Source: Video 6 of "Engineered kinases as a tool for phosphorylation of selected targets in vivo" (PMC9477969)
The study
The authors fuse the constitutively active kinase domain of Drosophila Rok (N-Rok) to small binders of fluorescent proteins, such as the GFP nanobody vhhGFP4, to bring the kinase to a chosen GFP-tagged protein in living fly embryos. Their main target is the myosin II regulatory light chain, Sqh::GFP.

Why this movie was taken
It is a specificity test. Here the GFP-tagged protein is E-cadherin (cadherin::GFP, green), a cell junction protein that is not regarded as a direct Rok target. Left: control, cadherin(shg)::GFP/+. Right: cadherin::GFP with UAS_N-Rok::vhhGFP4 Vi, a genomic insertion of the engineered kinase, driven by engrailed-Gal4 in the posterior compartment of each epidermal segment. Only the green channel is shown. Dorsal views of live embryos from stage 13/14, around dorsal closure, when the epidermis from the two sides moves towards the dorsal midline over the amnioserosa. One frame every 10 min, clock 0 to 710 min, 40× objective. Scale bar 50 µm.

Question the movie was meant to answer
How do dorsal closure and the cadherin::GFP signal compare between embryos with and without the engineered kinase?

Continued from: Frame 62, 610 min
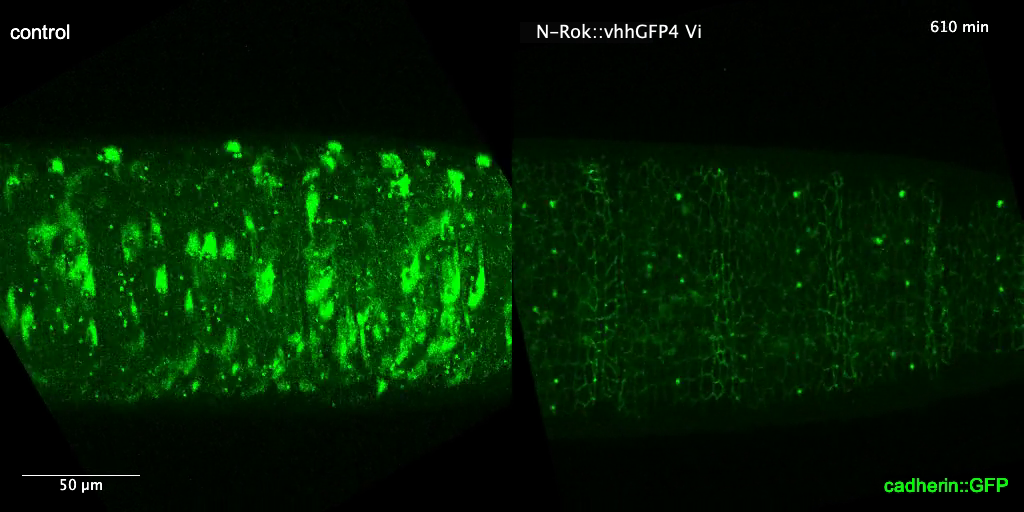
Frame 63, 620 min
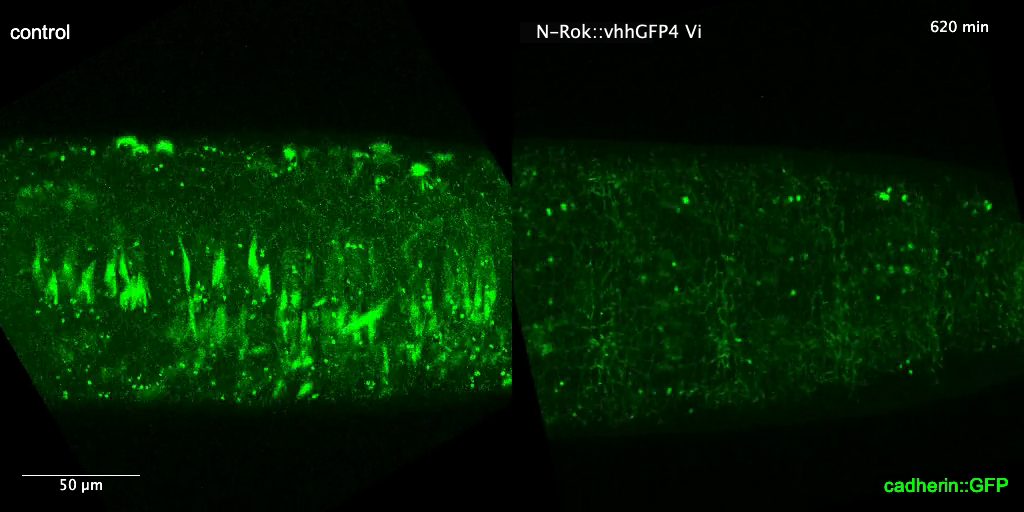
The control stays in its vigorous bout, while the kinase embryo leaves rest and starts to twitch again. In the control, the large bright bodies have changed from rounded or hooked forms scattered over the back to slender, tapered streaks, gathered mainly between the midline and one flank. The other half of the back is largely clear, apart from a few blobs at its edge. Such a redistribution within ten minutes fits muscle contractions rolling or shifting the body, or moving deeper organs, better than cells rearranging. Streaks repeated side by side, roughly 10 µm apart, are again probably copies of fewer structures. Deeper cadherin-rich epithelium remains possible, as does autofluorescent gut content.

In the kinase embryo, the closed outlines of 610 min break into short fragments, and some sensory-organ junctions double or form short rows. The four stripes still lie about where they were, so this movement is probably mild, and nothing suggests that the junctions themselves have failed.

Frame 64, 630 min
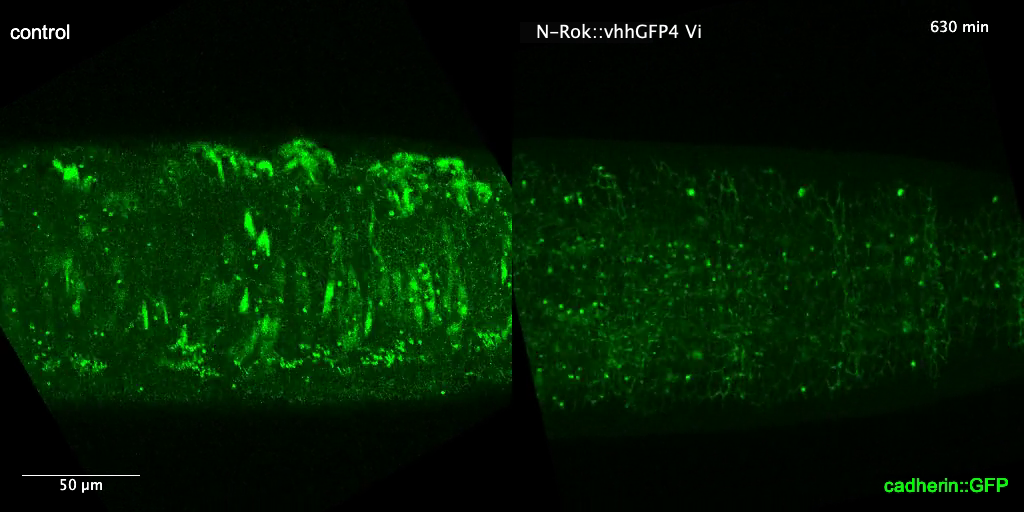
The control's strong bout continues, while the kinase embryo is only partly quiet. In the control, the bright bodies shift again: lobed masses now gather along the flank that was largely clear at 620 min, and fewer slender streaks remain between the midline and the other flank. One pair near the midline keeps its side-by-side arrangement but lies about 12 µm nearer the newly crowded flank. It may be the same structure carried by a body roll, though its identity remains unknown. Along the opposite flank, presumed sensory-organ junctions are copied into compact clusters repeated roughly 40-45 µm apart, so neighbouring segments probably twitched together.

In the kinase embryo, cadherin again outlines closed cells toward one flank and the tapered end, where the stripes are clearest. Sensory-organ junctions near that flank are mostly single, but those around the midline in the broader part still repeat in rows. Movement probably coincided with only part of the scan, and the recovered outlines again argue against junction failure.

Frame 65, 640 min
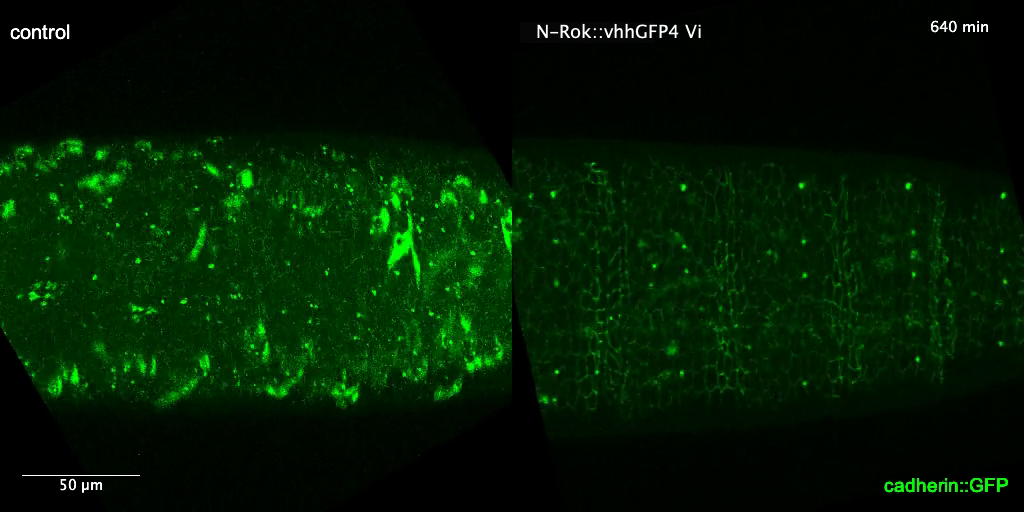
The kinase embryo comes fully to rest, while the control keeps moving. With its muscles quiet, the kinase embryo's midline rows of copied spots collapse back to single sensory-organ junctions, and cadherin outlines a closed epidermis from flank to flank. Its four stripes cross the back as ladder-like columns of small cells, joined to larger, fainter neighbours without a gap. Stripe spacing falls from about 50 µm to 40 µm toward the tapered end, as at 610 min, so lengthening has levelled off. After more than ten hours, kinase recruitment still has not visibly broken adhesion.

In the control, the streaks across the back largely disappear, and bright bodies now line both flanks, with one branched body around a dark hole left near the midline. A simple roll should expose mainly one flank, so my roll explanation is probably incomplete: contractions may also flatten the body or displace deeper organs. Tracheal or gut epithelium is possible, but not shown.

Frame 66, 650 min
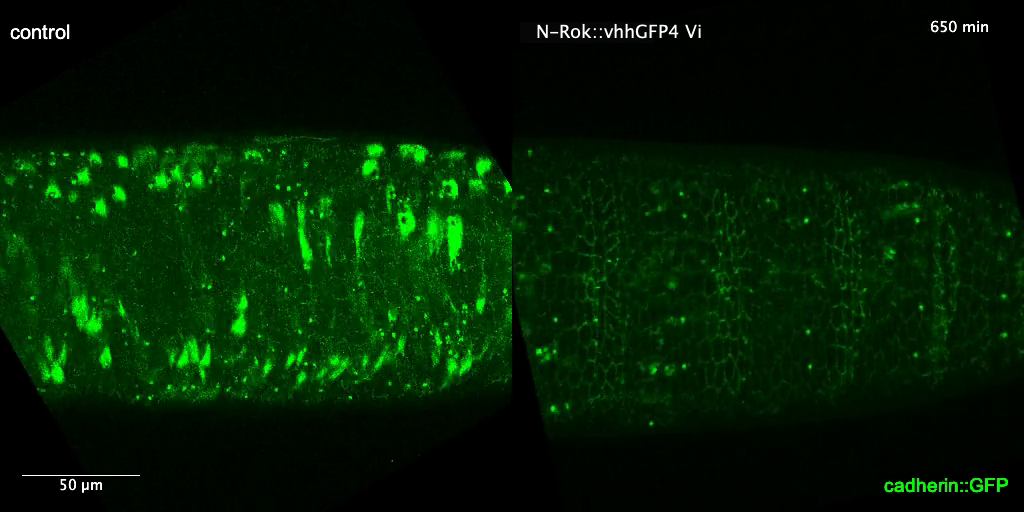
The control's vigorous bout runs into its sixth frame, while the kinase embryo stays nearly at rest and begins to twitch only locally. In the control, muscle contractions have probably displaced the body or deeper organs again: slender streaks return between the midline and one flank, and the opposite flank carries a row of short, slanted bodies that look like repeated copies. The branched body around a dark hole gives way to a compact, ring-like one under 10 µm away, with another ring closer to the flank. If these are the same structure, the persistent hole favours a hollow tube or pocket, perhaps trachea, over solid gut content, but this remains a guess. Only fragments of cell outlines show, so the junctions cannot be judged.

In the kinase embryo, cadherin still outlines closed cells, and the four stripes hold their places and spacing. A few sensory-organ junctions repeat in small clusters toward one flank without breaking the stripes, so the engrailed-like cells still adhere. A round bright body about 5 µm across also appears near the midline beside the most tapered stripe. It is larger than a sensory-organ junction and is probably something deeper coming into the scan.

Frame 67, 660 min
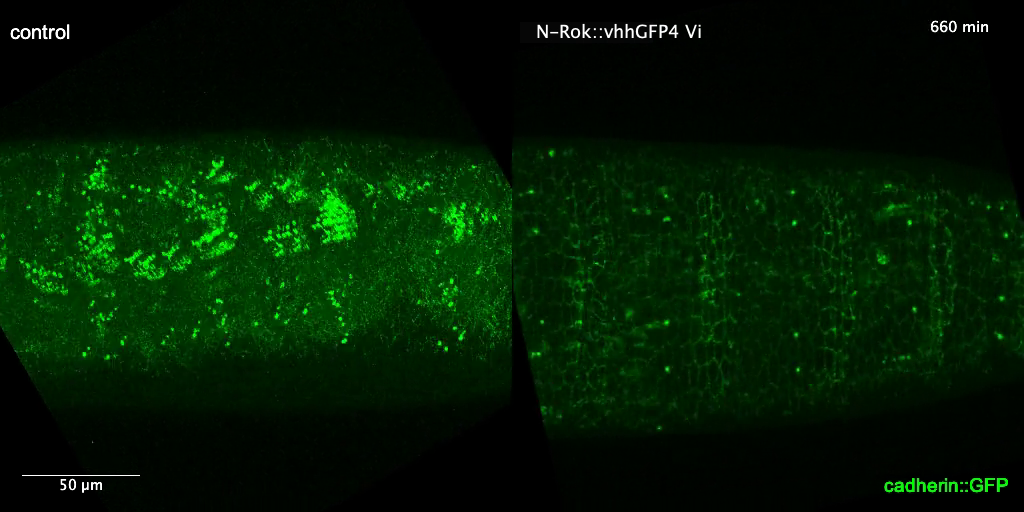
The control's large bright bodies disappear within ten minutes, while its muscles probably keep moving it. In their place, presumed sensory-organ junctions are copied many times, in clusters about 50 µm apart that match the segment spacing. One cluster is so dense that its copies nearly fuse into a single mass. Some of the earlier bodies may have been such fused copies, but hardly all: most were smooth, and they were brighter than single sensory-organ junctions, whereas smearing a small spot should dim it. Deeper or folded cadherin-rich tissue, or bright gut content, therefore remains possible. Tissue along one flank also drops out of view by roughly 15-20 µm, so the body has probably rolled or contracted. Only speckle remains of the cell outlines, so junction integrity cannot be judged.

The kinase embryo stays nearly at rest. Its four stripes shift together by a few micrometres toward the broader end, as expected if a mild contraction carries the sheet as a unit. The round body seen at 650 min moves with them. Some outlines blur near the midline, where spots double, but the stripe cells remain joined to their neighbours without a visible gap.

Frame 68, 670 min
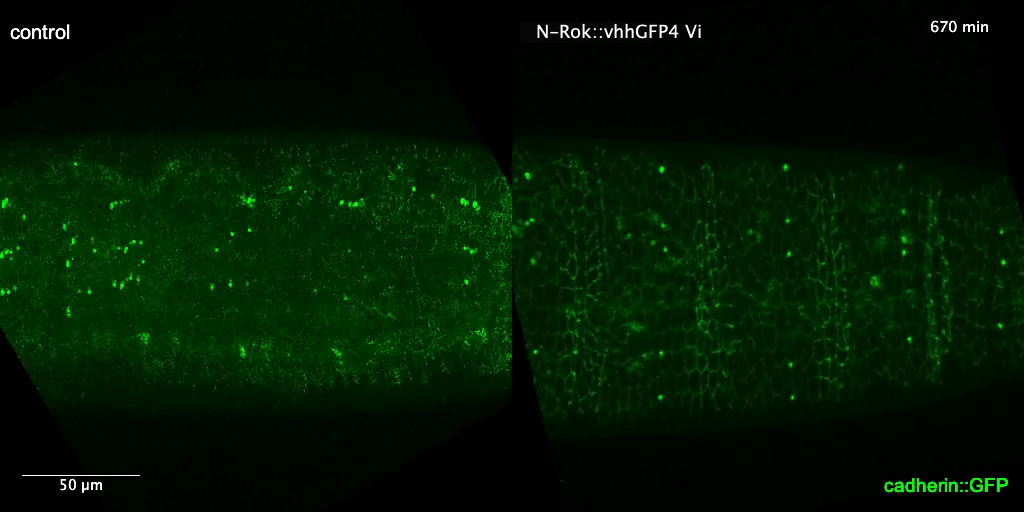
The control's vigorous bout eases after more than an hour, and the kinase embryo returns to full rest. In the control, the dense clusters collapse within ten minutes to small groups and scattered spots, with groups along one flank about 45-55 µm apart, near the segment length. So rapid a loss again means that muscle movement had copied a few sensory-organ junctions many times. The large bright bodies stay away, so they were no lasting new tissue. Along the other flank, the tissue lost at 660 min comes back into view by roughly 10-15 µm, probably as the body unrolls or relaxes. Cell outlines remain mostly speckle, so some twitching probably continues and junctions cannot yet be judged.

In the kinase embryo, cadherin again outlines closed cells across the back, including the midline region blurred at 660 min. Sensory-organ junctions are mostly single, and the four stripes cross the back without a visible gap. The round body beside the most tapered stripe is still there with the embryo at rest, so it is a real structure rather than a motion copy. After more than eleven hours, the engrailed-like cells still adhere to one another and to their neighbours.

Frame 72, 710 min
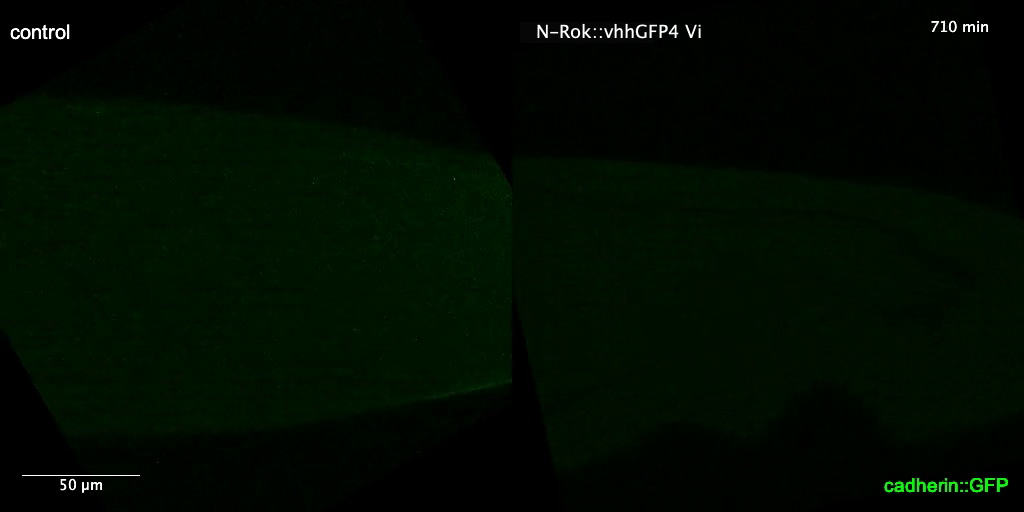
Up to 700 min the control keeps twitching while the kinase embryo stays nearly at rest, its epidermis intact. The control's sensory-organ junctions scatter at 680 min, then are copied into clusters in several segments at 690-700 min. Its cell outlines return only in fragments, so the easing at 670 min was not lasting rest. In the kinase embryo, four stripes of small, strongly outlined cells still cross the back at 700 min, slightly blurred but without a visible gap.

At 710 min cadherin::GFP vanishes from both embryos at once, leaving dim body silhouettes: the control's is broader, the kinase embryo's shifted and notched along one flank. Embryos of different age and genotype would hardly lose their junctions together in ten minutes; the last scan probably missed the epidermal plane or was incomplete, so it says nothing about adhesion.

Overall, both embryos close their backs, and recruiting Rok to cadherin neither visibly blocks closure nor breaks adhesion. The stripes' stronger cadherin signal could reflect a kinase effect or nanobody binding. The control's much weaker segmental bands make normal pattern alone an unlikely cause.

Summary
During dorsal closure, amnioserosa contraction, a leading-edge actomyosin cable and zipping are known to draw the epidermal flanks together, while E-cadherin transmits tension between cells. Here both embryos start open at 0 min, the kinase embryo's gap being broader. The control's flanks meet by about 100 min and the kinase embryo's by 140-150 min. The kinase embryo's opening trails by 40-50 minutes in length but only about 20 in width until 80 min; it lingers near 30 µm wide at 90-110 min and ends about 40 minutes behind. Segment lengthening also trails by about 40 minutes, favouring a younger start. Cadherin-rich midline seams then fade, probably as new contacts mature. Rows of presumed sensory-organ junctions begin to spread before closure ends, reach roughly 31-39 µm apart at 140 min and 43-53 µm by 400 min, then level off as segments stop lengthening. Copied spots, probably from muscle movement during scanning, appear from about 180 min in the control and 240 min in the kinase embryo. Bouts of movement blur outlines, but rest restores them: the kinase embryo's striped epidermis is continuous at 560, 610, 640 and 670 min. The signal lost from both at 710 min probably reflects a missed plane.

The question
The movie answers this partly. Closure looks broadly alike: both embryos narrow, zip and seal (0-150 min), and the kinase embryo closes without visible tearing or blockage, though its late narrowing pauses briefly and one stripe's leading edge hangs back in a small notch (100-130 min). Cadherin::GFP differs: segmental stripes matching the engrailed pattern are strong in the kinase embryo from 0 min and, whenever it rests, keep their contrast to 700 min. The control shows only faint bands (130 min), about a third as strong or less, even when its outlines are clear (460-490 min). The stripe cells stay joined to their neighbours (560, 640 min), so adhesion is not visibly broken. This supports specificity, but there is one embryo per genotype, stages are not matched, kinase level and activity are not shown, and the stripes have no nanobody-only control. Small delays or tension changes could be missed.

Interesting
1. Cadherin is stronger in engrailed-like stripes before the flanks meet (0 min), with junctions roughly 1.8 times as bright as those between stripes in later rest frames. Nanobody binding may brighten or stabilise cadherin::GFP; an anti-GFP nanobody raised EGFP emission about 1.5-fold in solution (PMC7753935). Alternatively, junctional Rok may activate nearby myosin and crowd cells. The difference is fairly certain, its cause unknown. Test nanobody alone and a kinase-dead fusion, with phospho-Sqh staining, cell-area measurements and FRAP.

2. Segments lengthen for hours, beginning before closure ends, with or without the kinase. The dorsoventrally stretched epidermis may relax or be pulled by body elongation. I am confident of the lengthening, not its driver. Test by tracking cell shapes, laser cutting, and blocking muscle contraction.

3. Large bright bodies appear in the control at 600-650 min and vanish by 660. They are brighter than single sensory-organ junctions, so smearing of those is unlikely to explain most of them; folded epidermis, deeper epithelium displaced by contraction or bright gut content remain possible. Their link to movement is likely, their identity very uncertain. Test with fast volumetric imaging, tracheal and gut markers, and paralysed embryos; a GFP-free embryo would reveal autofluorescence.

